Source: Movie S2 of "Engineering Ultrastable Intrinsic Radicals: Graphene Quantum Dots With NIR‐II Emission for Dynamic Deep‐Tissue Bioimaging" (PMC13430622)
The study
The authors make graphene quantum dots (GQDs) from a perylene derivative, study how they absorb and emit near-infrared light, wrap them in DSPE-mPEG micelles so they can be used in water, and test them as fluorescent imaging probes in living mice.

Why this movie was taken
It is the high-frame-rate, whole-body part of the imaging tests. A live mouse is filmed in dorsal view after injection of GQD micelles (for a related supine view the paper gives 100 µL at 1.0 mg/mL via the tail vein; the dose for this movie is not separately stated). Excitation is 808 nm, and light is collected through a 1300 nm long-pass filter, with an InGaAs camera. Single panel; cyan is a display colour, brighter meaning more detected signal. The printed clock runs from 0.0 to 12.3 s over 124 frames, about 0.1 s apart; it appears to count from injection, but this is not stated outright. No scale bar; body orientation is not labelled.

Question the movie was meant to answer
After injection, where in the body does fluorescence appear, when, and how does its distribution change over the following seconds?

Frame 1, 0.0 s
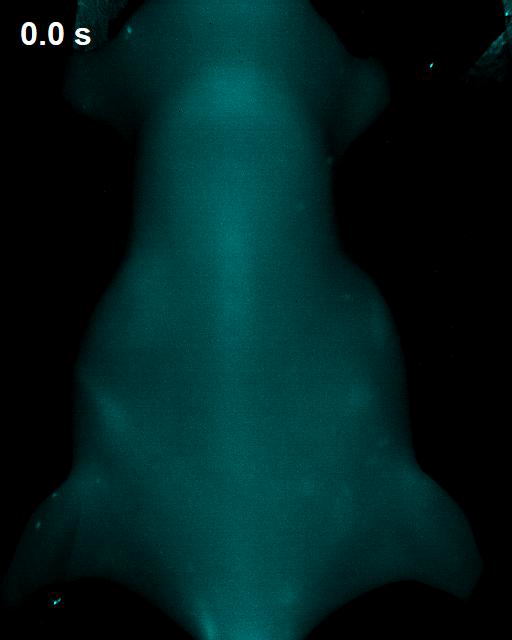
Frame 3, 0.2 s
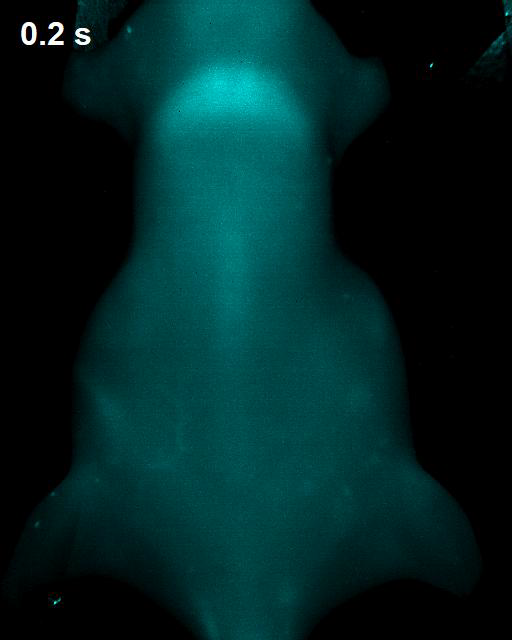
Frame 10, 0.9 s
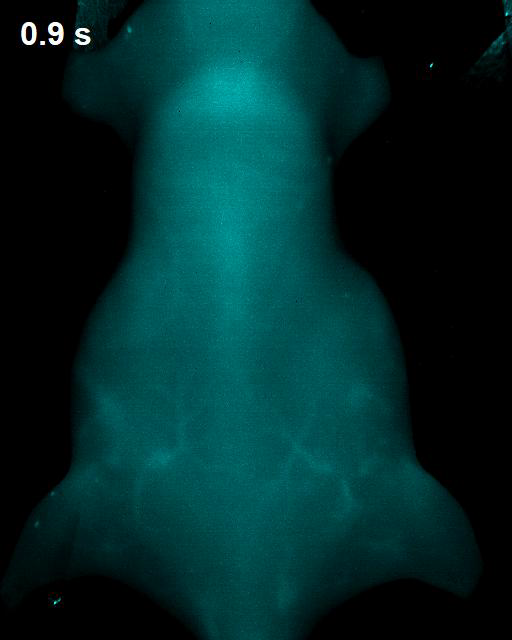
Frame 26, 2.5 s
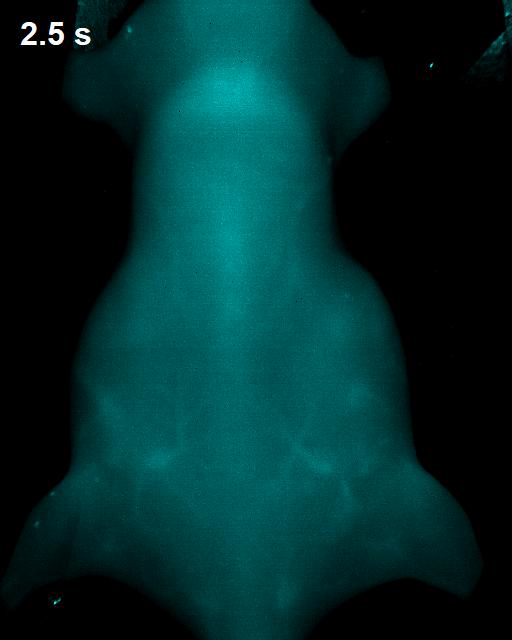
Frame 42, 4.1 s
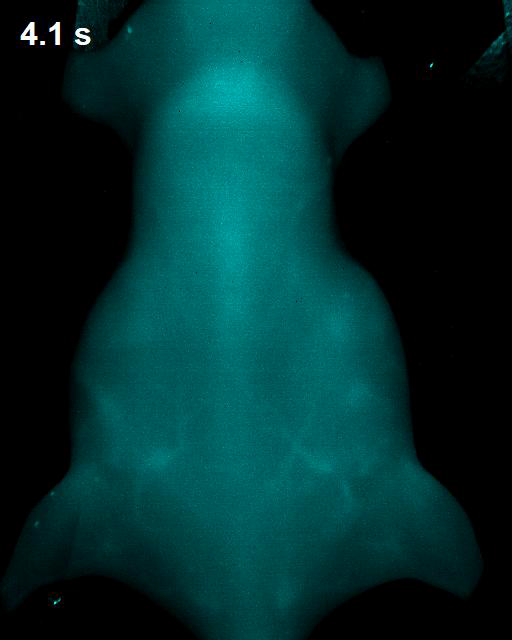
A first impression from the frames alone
Lung-to-artery passage takes only one or two frames in both passes, too fast for the printed clock. Seen: lungs brighten at 0.1 s and dome and fine arteries at 0.2 s; in the second pass lungs brighten at 5.7 s and the dome at 5.9 s. Because the delay repeats, tracer already sitting in the lungs at the start is a weaker explanation. Known: pulmonary transit in mice was measured at about 0.75 s (PMC7921594), and blood must pass the right heart, lung capillaries and left heart. Inference: the clock may understate real time, perhaps through skipped frames or a wrong frame interval. If so, the whole movie lasts longer than 12.3 s, and early macrophage capture in the patch behind the ribs becomes more plausible.

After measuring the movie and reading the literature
The movie's clock probably runs too fast
In both of the two dye arrivals in this one mouse movie, dye crosses the lungs and heart in about 0.1 s of printed time, whereas other mouse studies measure about 0.75 to 1.3 s, so the printed clock probably understates real time several-fold, at least around the arrivals.

The deciding test, raw camera timestamps, was unavailable, and breathing could not serve as a second clock. The case rests on 2 of 2 tracer arrivals in one mouse.

Tracer from the tail vein must pass the right heart, lung capillaries and left heart before any artery brightens. The movie shows that order. From frame 1 to 2 only two symmetric lung fields light up; one frame later the dome, spine, left kidney area and a flank vessel switch on while the lungs fade. After a shadowing episode, perhaps a second dose (inferred), it repeats: lungs at frame 58, dome at 59-60, kidneys at about 60. In both passes 39 of 39 downstream blocks reach half-rise after every lung block.

The dome follows the lungs by 0.90 frames and 1.33 frames, the left kidney area by 1.92 and 1.83. Before the second arrival the lungs are flat for three frames, then jump. The dome's transient peak is 2 frames wide both times. The lungs keep creeping upward, so a late plateau shortens the lag and can even reverse it at 75% rise; no setting gives a dome lag above 1.48 frames. By the clock that is at most about 0.15 s.

Published mouse transit is 0.745 s, with a left-ventricular bolus width of 1.04 s and 0.133 s per beat (PMC7921594); others give 0.83-1.34 s. At 31.7 uL per beat and 177 uL of lung blood, crossing takes several beats; the clock allows about one. These yardsticks suggest roughly 0.5-1.5 s per frame (inference). My path starts in the lung field rather than the right ventricle, so the factor is uncertain.

I support the reader: the clock understates time across the arrivals (about 90%), probably over the whole movie (about 80%), which would then last about 60-160 s. Wrong interval and skipped frames are untested as causes, and loss only around arrivals cannot be excluded. Chest motion is real, but its autocorrelation overlaps noise and fast breathing at 10 Hz, so I do not count it.

The paper states lungs first at "0.20 s", then spine, organs "within 10 s", taking the labels at face value. I found no frame rate or exposure for this movie in the passages read. Fig. 5f could not be opened; S65 and S66 show other experiments. The other movie shows molecular orbitals.

Organ order stands; absolute seconds should be treated with caution. This is a timing artefact, not new biology. Early capture by cells in the side patch was not tested.

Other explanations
1. Frames lost only around each arrival, clock otherwise right: about 10%. It would have to match in 2 of 2 passes, and later curves are smooth, but it cannot be excluded. This too makes the printed delays wrong.
2. Clock right, passage really about 0.1 s: about 5%. Needs crossing in about one beat. For: lung-field to dome is a shorter path than ventricle to ventricle. Against: lung blood volume and bolus width.
3. Lungs filled earlier than seen: about 5%. Open for pass 1 (left-censored). Against in pass 2: flat for three frames, then a jump.
4. Dome filled by venous reflux: unlikely as a full account, since kidney and flank regions follow within about 1.4-2.9 frames; dome anatomy is not established.
5. Lung light scattering into the dome: rejected; the dome is sharply bounded and brightens while lungs fade.

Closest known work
Nearest: PMC7921594 (opened), mouse transit 745 +/- 81 ms, LV bolus width 1042 ms, RR 133 ms, isoflurane. Same ordered first pass; differs in ventricle-to-ventricle timing, 1 uL bolus, older FVB mice. PMC4486932 (opened): ICG RV-LV peak delay 1.24 s at 50 volumes per second. PMC3485229 (opened): brain ICG rise 2.7 s, 580 ms frames. PMC5454457 (opened): NIR-II at 50 frames per second, hindlimb artery cardiac cycles; no lung-to-artery delay in passages read. Left as new: only the warning that this movie's printed clock conflicts with these values. No new biology.

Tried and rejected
Breathing as an internal clock: chest motion is real (left-right correlation up to -0.98) but without a clean line. Simulation: regular 0.7-1.5 Hz breathing with low noise at a true 10 Hz gives +0.16 to +0.31, unlike the data, but noisy 10 Hz breathing, 3.5 Hz breathing and white noise overlap the measured values, so the test is dropped. Early PCA components were dominated by clock digits. Duplicates and drift: none. Shadow-driven lung rise in pass 2: rejected. Lag with a late lung plateau: shrinks or turns negative, reported as a limit. Pass-2 lower-body vessel timing: unusable (shadow). Heartbeat not attempted. Macrophage capture in the patch not tested.

